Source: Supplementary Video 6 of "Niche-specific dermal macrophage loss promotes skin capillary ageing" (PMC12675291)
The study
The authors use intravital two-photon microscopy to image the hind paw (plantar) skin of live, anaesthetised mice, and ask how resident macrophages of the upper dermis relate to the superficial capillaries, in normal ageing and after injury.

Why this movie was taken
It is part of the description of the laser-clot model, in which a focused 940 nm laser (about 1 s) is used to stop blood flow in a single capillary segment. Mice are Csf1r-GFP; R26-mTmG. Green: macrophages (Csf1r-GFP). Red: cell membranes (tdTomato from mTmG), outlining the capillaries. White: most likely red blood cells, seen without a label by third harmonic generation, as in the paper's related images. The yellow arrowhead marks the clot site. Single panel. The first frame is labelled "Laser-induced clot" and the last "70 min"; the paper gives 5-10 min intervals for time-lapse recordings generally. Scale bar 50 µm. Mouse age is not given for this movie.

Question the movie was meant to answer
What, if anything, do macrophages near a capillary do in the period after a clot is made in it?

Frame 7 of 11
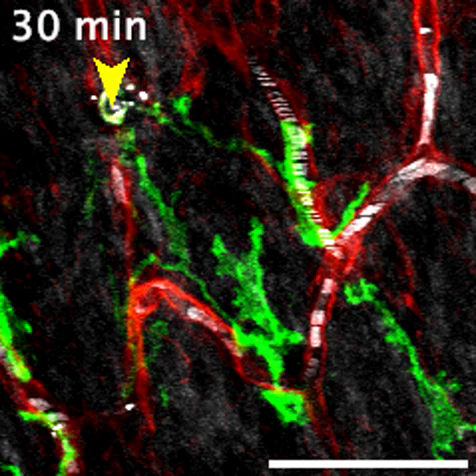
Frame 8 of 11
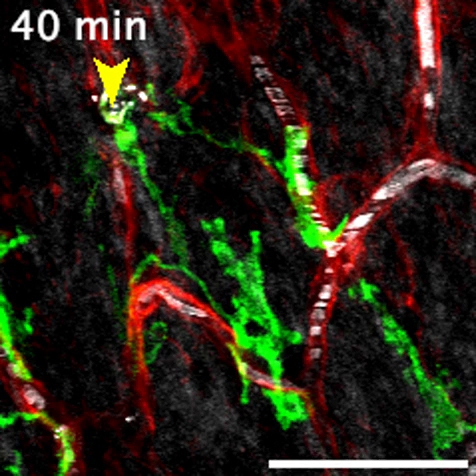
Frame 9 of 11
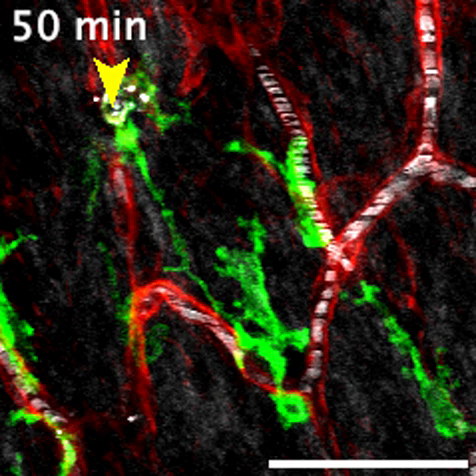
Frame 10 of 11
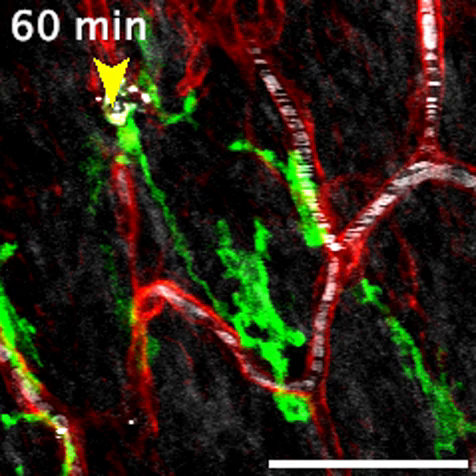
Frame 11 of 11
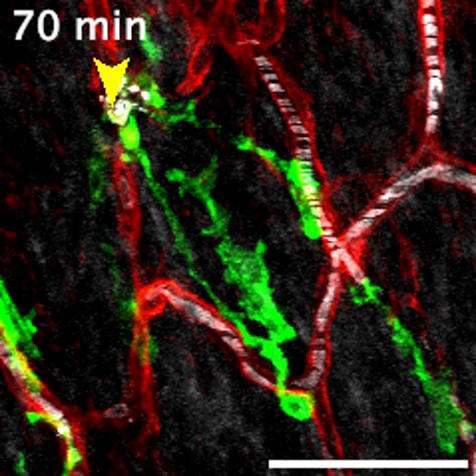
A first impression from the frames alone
A macrophage process ends in a bulb on the axis of the blocked capillary, in the place the packed blood left. Seen: packed blood just below the clot at 0-20 min is missing at 30 min, when a Csf1r-GFP patch lies there. By 40 min the patch is a compact bulb that stays to 70 min, fed by a thin process beside the segment. It lies in line with the vessel rather than clearly flanking it. Inference: the process may have passed through a damaged wall into the lumen, taken up red cells, or capped the stump. It could also lie above or below the vessel in projection. An intraluminal process from an anchored perivascular macrophage would be a different mode of response from simple abluminal contact. Heat-induced autofluorescence could explain signal inside the clot itself, but less easily a bulb that appears late and is joined to a process.

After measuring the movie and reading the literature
Macrophage arm swells beside a blocked capillary's clot
In the one clot filmed, a nearby macrophage's thin arm ended within 40 minutes in a cell-sized swelling over one edge of the blocked skin capillary, where trapped blood had just disappeared, but the movie cannot show whether the swelling is inside the vessel.

This rests on one bulb at one clot. The test that would settle whether it is inside the vessel, a depth view with a wall or plasma label, cannot be run on this movie.

After the laser clot, trapped blood below it stays as a packed column for at least 20 minutes. By 30 minutes it is gone: white drops from 124 to 30 and does not return, while a flowing vessel dips and recovers. At that time there is only a faint green patch at the right edge of the space. From 40 to 70 minutes it is a compact swelling of 31-40 µm2 joined to a thin process running beside the vessel. The bulb is real.

It is not on the axis. Its centre is 1.7-2.1 µm to the right of the former column; it covers the right half and the tissue beyond, little of the left half, and straddles the old right wall. The stump has narrowed to a tip below and to the left, with a second small green foot on it. This looks more like a process spread over a broken edge than a plug in a tube. Blood was gone while most of the space was still free of green, so the movie does not show that the bulb pushed it out or ate it.

The bulb reddens: core red rises from 28-38 before it arrives to 114, without a matching rise in stump or neighbours, while its own process stays low. In frames 9-11 no equally bright green tile elsewhere is as red; in frame 8, 3 of 10 near a vessel are redder. Early uptake of membrane debris would fit, but so would wall material moving into the same projection. It holds no bright third-harmonic signal. The paper's videos are typically projections of 4-8 µm.

The paper already pictures the event. Extended Data Fig. 5e is the same field, and its 1-hour inset shows bulb and foot without comment. The paper plots macrophage extension and reports engulfment of red-cell debris. That panel names a different mouse line from the video caption, which matters: in the Cre line, green cells should have no red of their own. The other clot figures opened show no intraluminal process. Dermal macrophage protrusions into uninjured vessels were published in 2016 (PMC4961461).

In sum: a real, already pictured local response to one clot, probably capping of a broken edge, with an unproven hint of debris uptake within 70 minutes. Entry into the lumen is possible but unlikely.

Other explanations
1. Process truly inside the lumen: about 13%. For: overlaps half of the old column, wall outline lost there, dermal macrophages can protrude into vessels (PMC4961461). Against: first seen at the right edge, offset about 2 µm, left half mostly empty, straddles the old wall. Videos are typically projections of 4-8 µm of sections, about one capillary width.
2. Process merely above or below the vessel: about 12%. For: projection; pre-existing red. Against: blunt swelling confined to the gap between clot and stump, foot on the stump tip.
3. Recruited round leukocyte touching the process: about 8%. For: 6-7 µm size, barely joined at frame 7. Against: joined and in place in 4 of 4 later frames; almost no Gr-1+ cells at 16 clots at 0, 6, 24 h (ED Fig. 7e, a check, in macrophage-ablated regions).
4. Heat autofluorescence or focus shift: about 2%. For: yellow-white clot ring from the first frame. Against: bulb is late, joined to a process, almost no white; flowing vessels recover while the column does not.
Cause of the blood loss (retraction, lysis, leak, small depth shift) is undecided; removal by the macrophage is not shown.

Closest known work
Nearest opened: PMC12675291 (source): same field, same bulb pictured; extension and engulfment reported. Left as new: only its position relative to the old wall, the blood being gone before the bulb fills, and its rising redness.
PMC4961461 (eLife 2016, opened): mouse ear-dermis perivascular macrophages send protrusions between endothelial cells into the lumen and carry vesicles back. Same idea of an anchored cell reaching in; differs: steady state, flowing vessels, ear, lumen entry proved with tracer.
Uderhardt 2019 (resident macrophage cloaking of laser microlesions; not opened, known from the source text and peer review, checks, and cited in PMC8648768, seen only as a search listing): same rapid extension to laser damage, other tissue.
PMC8421455 (capillary-associated microglia; abstract opening only): brain counterpart of capillary contact, not clot response.

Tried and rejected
General dimming or focus loss as the cause of missing blood. Lateral drift as the cause of the offset (shifts up to 4 px, corrected). Green bleed-through as the cause of redness (saturated green far from vessels has median R 14-16). Intact, third-harmonic-bright red cells inside the bulb by 70 min. Stump midline extrapolation gives x=116-121 at bulb height, left of the bulb. Redness as proof of uptake: not accepted, since red pre-existed and vessel overlap matches it in frame 8. Searches for macrophage plugging of injured capillaries gave no closer match.

